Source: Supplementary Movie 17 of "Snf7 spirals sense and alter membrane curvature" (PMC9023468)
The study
The authors use high-speed atomic force microscopy (HS-AFM) to film purified budding yeast Snf7, the main ESCRT-III protein, assembling on artificial lipid bilayers (DOPC/DOPS 6:4) on flat rigid, patterned or soft supports. There are no cells.

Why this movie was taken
It belongs to the soft-support experiments, where the bilayer lies on a layer of PDMS about 10 µm thick. It shows one spiral, pre-formed from Snf7, after Vps2 and Vps24 (two other ESCRT-III proteins) were added to the solution at Snf7:Vps2:Vps24 2:1:1. Other movies show spirals of Snf7 alone. There is no fluorescent marker: grey level is surface height (brighter normally means higher; the file gives no height scale). The left panel is the time-lapse, with a printed clock from s 000 to s 099, read as seconds. At the end, two still panels are added: averages of s 0-49 and s 50-99. Scale bar 50 nm.

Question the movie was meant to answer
With Vps2 and Vps24 present, does the height or shape of the spiral change over time on a soft support, and if so, where in the spiral?

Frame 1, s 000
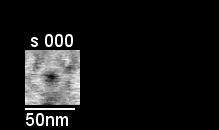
Snf7 has polymerised into a flat spiral on a negatively charged bilayer, and at the start its centre is the lowest point in the field. Snf7 subunits bind DOPS through a basic surface that runs along the polymer, and join end to end into filaments (PMC4720517). In other work these filaments curl into spirals whose inner turns are bent tighter than they prefer and outer turns less, so the spiral is thought to store elastic energy like a watch spring. In cells, Vps2 and Vps24 bind alongside Snf7, and with Vps4 they remodel the polymer as membrane necks are shaped and cut. No Vps4 is listed here, so any change would probably come from the stress already stored, from Vps2 and Vps24 binding, or from both.

The 10 µm PDMS layer matters because a bilayer on a rigid support can hardly bend, whereas this one may yield, so buckling out of plane could appear as a height change.

Now a depression roughly 10-13 nm across sits inside a higher, uneven surround, which fits a spiral's central opening with its inner turns around it. Individual filaments are not resolved, and smaller low patches farther out may be gaps between turns, gaps between this spiral and its neighbours, or scan noise. Vps2 and Vps24 are already present, but one frame cannot show whether they have bound.

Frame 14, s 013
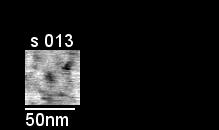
Over these 13 s the spiral keeps its form: its centre stays low throughout, and the inner turns show no lasting rise or fall. The opening is as deep as ever at s 006, shallowest at s 010-011 and in between now, so it swings from scan to scan without a trend. Vps2 and Vps24 may already be binding, but any binding has not produced a lasting height change at the centre.

The less stable part is farther out. Low patches come and go roughly 20 nm from the centre, on several sides, and one has been clearly deep in most scans since s 008. Their similar distance from the centre makes structure more likely than pure noise. In companion movies of Snf7 alone on PDMS, closely packed spirals leave low, roughly triangular gaps where neighbours meet, so these patches probably mark the rim of a small spiral and the bilayer left between it and its neighbours. Gaps between its own turns remain possible, and uneven tip tracking on a soft support could also make patches flicker, so this is not evidence of remodelling.

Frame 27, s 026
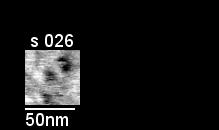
The spiral's centre has not risen, and one gap at its rim has become a recurrent low region. The central opening is compact and deep at s 017-018, broader and shallower at s 021-022, as deep as at any time so far at s 023, and shallower again now. It swings both ways, so the inner turns are neither lifting nor closing in.

The off-centre gap, about 20 nm from the centre, fades at s 016-019 and then returns. From s 020 it spans roughly 15 nm, and it now looks at least as deep as the centre. Its return at the same place makes random tip-tracking error unlikely, and its one-sidedness argues against an even groove between turns. A place where this spiral and its neighbours fail to meet, exposing bilayer, fits better, as in the packed Snf7-alone spirals of companion movies; a missing filament segment or local sinking of the soft support is also possible. The flicker may then reflect small movements of the outer filaments or how well the tip reaches into a narrow gap. Other outer patches still come and go, and nothing here reports Vps2 or Vps24 binding.

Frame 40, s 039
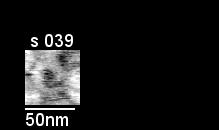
The spiral's centre nearly loses its depression for one scan, then regains it, so the inner turns still show no lasting rise. The opening is deep at s 028 and s 030, shallows over s 031-032, almost vanishes at s 033 and is back to its usual depth at s 034. A brief lift of the innermost turns could do this, but height contrast is somewhat weaker across the whole field in that scan, so poor tip contact is as likely. The opening is shallow again at s 037 and broad and streaked at s 039, with no trend that could be credited to Vps2 and Vps24.

The gap at the rim still comes and goes: deep at s 030, it fades into a diffuse band by s 032-033, and a low patch is back nearby at s 038-039. A second rim gap, on another side, is very deep for single scans at s 027 and s 031. Around s 032 low stretches join these places into a broken arc roughly 20 nm from the centre. An arc joining recurrent gaps fits the outer boundary of the spiral against its neighbours, although a groove between its own outer turns is not excluded. The outer filaments probably shift slightly there while the centre holds its place.

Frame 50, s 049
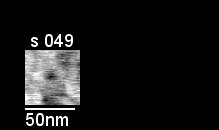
The spiral reaches the end of its first 50 s with its centre still low, so the inner turns have not lastingly risen or sunk under Vps2 and Vps24. The opening is compact at s 040, broad and streaked at s 041, compact again by s 042, faint at s 043-044, deep at s 045-047 and about 8 nm across now. The small size now is no narrowing trend, because equally small openings came and went earlier.

The boundary of the spiral shows better than before. At s 042 a curved low band follows about a quarter-turn, 20-25 nm from the centre, and it is still faintly visible at s 044. An arc concentric with the opening, ending in gaps that recur at the same places, fits the edge of a small spiral against its neighbours; a parting between its own outer turns remains possible. At s 047 one end of it becomes a patch deeper than the centre, and most of that depth is gone by s 048. Outer filaments probably move apart and close again there, exposing bilayer, though brief yielding of the soft support or deeper tip entry could contribute. With no lasting change, nothing yet indicates remodelling by Vps2 and Vps24.

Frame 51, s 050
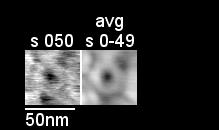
Averaged over the first 50 s, the Snf7 spiral has a stable form: a low central opening about 9-11 nm across, encircled by higher, uneven inner turns that peak about 11-12 nm from the centre. Because scan noise cancels in the average, much of the flicker in single scans was probably not the filaments moving, and the centre is confirmed as the lowest point.

About 20-26 nm out, low patches persist on three sides and are partly joined by a fainter band, which outlines a rounded polygon. From these corners faint low seams run outward between separate high areas. That layout is what packed spirals give in companion movies of Snf7 alone on PDMS, where triangular gaps mark the meeting points of neighbours. So this is probably a small spiral, roughly 40 nm across, hemmed in by others, and the low patches are bilayer left between them; a broken groove between its own turns would less easily send seams outward. The small field shows only the edges of any neighbours.

At s 050 the centre and one outer patch are deep again, within earlier variation. An average hides any trend within its window, so it serves as the baseline for judging later change.

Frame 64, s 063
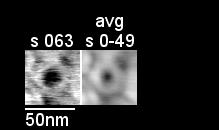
Over these 13 s the spiral shows its first lasting change: its centre sinks and its opening widens. The opening is small and faint at s 051-052, still shallow at s 053, then drops to near the darkest display level at s 054 and stays there in every scan. It widens over the next few seconds, to about 16-19 nm from s 058, nearly twice the baseline. The zone 6-10 nm from the centre, where the innermost turn should lie, loses height mainly at s 057-058, so the change starts at the centre and spreads outward. Beyond about 12 nm the height hardly changes and no raised rim forms. The display is saturated, so further sinking would be hidden.

The innermost turn has probably bent downward, out of the plane, with the bilayer into the PDMS; loss of that turn would also bare low membrane, and a broader hole lets the tip reach deeper. In companion movies spirals of Snf7 alone on PDMS make similar drops at the centre, one of them between successive seconds. Vps2 and Vps24 are therefore not required for such a change, though they could have triggered this one.

A rim gap also deepens at s 059-061, but no more than it did for single scans earlier, so a sharper tip or firmer tapping is an unlikely sole cause.

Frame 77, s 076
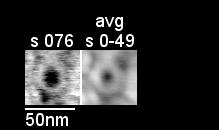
The spiral has settled into its new form: the centre stays deep in every scan from s 063 to s 076, and the opening has stopped widening, at roughly 16-19 nm. A shift within about 5 s followed by a plateau fits the innermost turn moving to another stable arrangement, most simply bent down with the bilayer into the PDMS. Steady disassembly would probably have kept enlarging the hole. Losing one turn at a stroke would also give a plateau, but in a companion movie a spiral of Snf7 alone lowered its centre and recovered several times, which a lost turn would not readily do. Because the display is saturated, slow further sinking cannot be excluded.

At s 072 the gaps at the rim nearly fade while the centre stays deep, which argues against a sharper tip or firmer tapping as the explanation. Those gaps still come and go, two being deep at s 067 and one at s 070 and s 076, so the lasting height change is confined to the inner 10-12 nm. Higher streaks cross the opening at s 067 but are gone at s 068, perhaps a loose filament end, a brief attempt to return, or poor tip tracking. Vps2 and Vps24 may help hold the new form, but nothing here reports their binding.

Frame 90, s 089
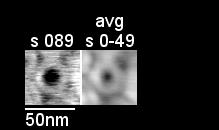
The spiral holds its new form: its centre stays far below the baseline in every scan, so the change has now lasted about 35 s since s 054. The inner turns are not rigid. At s 077 the opening is at its narrowest since the change, about 14 nm, and a little shallower; by s 079 it has reopened, it is widest at s 081-083, about 19-20 nm, and it is back to about 17-18 nm by s 085-089. This looks like flexing around a stable size instead of steady opening, although some of the scan-to-scan difference may be tip contact.

At s 089 the opening is nearly round, which would fit a continuous turn still bordering it, but it is elongated at s 088, so single scans say little about the edge. In other work Vps2 and Vps24 turn flat Snf7 spirals into three-dimensional helices (PMC8143795), and in simulations, tilting the filament's membrane-binding face makes a flat spiral buckle, with outer turns pushing the inner ones down (PMC6806514). Either could favour bending here.

The rim keeps its gaps, varying in depth, but one now usually lies several nanometres from its place in the baseline average and slightly farther out. Higher patches flank the opening at s 080 and s 087-089 without forming a complete raised rim, and may be tip overshoot.

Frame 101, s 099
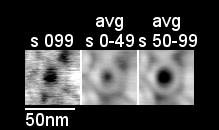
The spiral ends with its centre lower and wider than at the start, and the averages confirm that this is where it lastingly changed. Judged at the same height level, its opening grows from about 9-11 nm in the first average to about 17-18 nm in the second, with a core about 15 nm wide near the darkest display level, even though the second still includes the shallow scans of s 050-053. The zone that held the innermost turn, 6-10 nm from the centre, is now low, while the turns beyond about 12 nm keep their height. At s 099 the opening is ragged and about 16 nm across, within the range seen since the change, so it shows no recovery.

The gaps at the rim vary without comparable deepening at the centre's scale, so a sharper tip is an unlikely sole cause. They lie several nanometres from their earlier positions, so this spiral's outer edge or its neighbours probably shifted slightly.

Inner turns bending down would push membrane away from the protein-bearing side, the direction in which ESCRT-III buds form in cells. Out-of-plane bending into the PDMS is the likeliest reading; loss of an inner turn is not excluded. Spirals of Snf7 alone do the same in companion movies, so Vps2 and Vps24 are not needed for it, and this one spiral cannot show whether they promote or hold it.

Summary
Snf7 filaments curl on a charged bilayer into a spiral that is thought to store elastic energy. Here Vps2 and Vps24 were added, and the soft PDMS lets the membrane yield. From s 000 to s 053 the spiral kept its form: a low central opening, about 9-11 nm across in the average, lay inside higher inner turns, with single-scan swings such as its near disappearance at s 033. At s 054 the centre dropped, and by s 058 the opening had widened to about 16-19 nm. It then stayed near the darkest display level to s 099, mostly 16-19 nm wide, briefly 14 nm at s 077 and 20 nm at s 083. Low gaps about 20 nm out, probably where this small spiral meets packed neighbours, flickered and shifted by several nanometres. The innermost turn probably bent down, out of the plane, with the bilayer into the PDMS; loss of a turn is less likely. No Vps4 is listed, so stored stress, perhaps with partner binding, is a likelier driver than ATP-powered remodelling.

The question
Yes, height and shape change, and the lasting height change is confined to the inner 10-12 nm of the spiral. The answer is clear for where and when, but partial overall. The two averages at s 099 are the best evidence: at the same height level the opening grows from about 9-11 to 17-18 nm and becomes darker, while the turns beyond about 12 nm keep their height. Single scans at s 058-099 agree; s 000 and s 050 show the earlier state. The movie does not show how far the centre sank, because the display saturates and has no height scale, and it cannot fully separate bending from filament loss. It does not show that Vps2 and Vps24 caused the change: in companion movies, spirals of Snf7 alone on PDMS lower their centres in a similar way, so the partners are not required.

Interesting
The centre dropped between s 053 and s 054, the low zone spread outward over about 4 s, then it held. This could be a switch between two stable shapes, such as elastic buckling, instead of gradual disassembly. Fairly sure of the step, moderately sure of the cause. Calibrated height traces from many spirals, at several PDMS stiffnesses, would test it.

In one companion movie of Snf7 alone the centre dropped and recovered four times, staying down for about 2 to 28 s; here it stayed down for at least 45 s. Vps2 and Vps24, which turn flat Snf7 spirals into helices in other work (PMC8143795), might hold the lowered state. Low confidence, because other Snf7-alone spirals also end with low centres and this is one spiral. Dwell times from many paired spirals would tell.

One rim gap lies about 4 nm farther from the centre in the second average. Neighbouring spirals may have moved, or outer turns may have slid to accommodate the wider centre. Low confidence, because the gaps flicker, some were already changing before s 054, and the field is small. Wider fields that include neighbours, with filament tracking, would distinguish these.

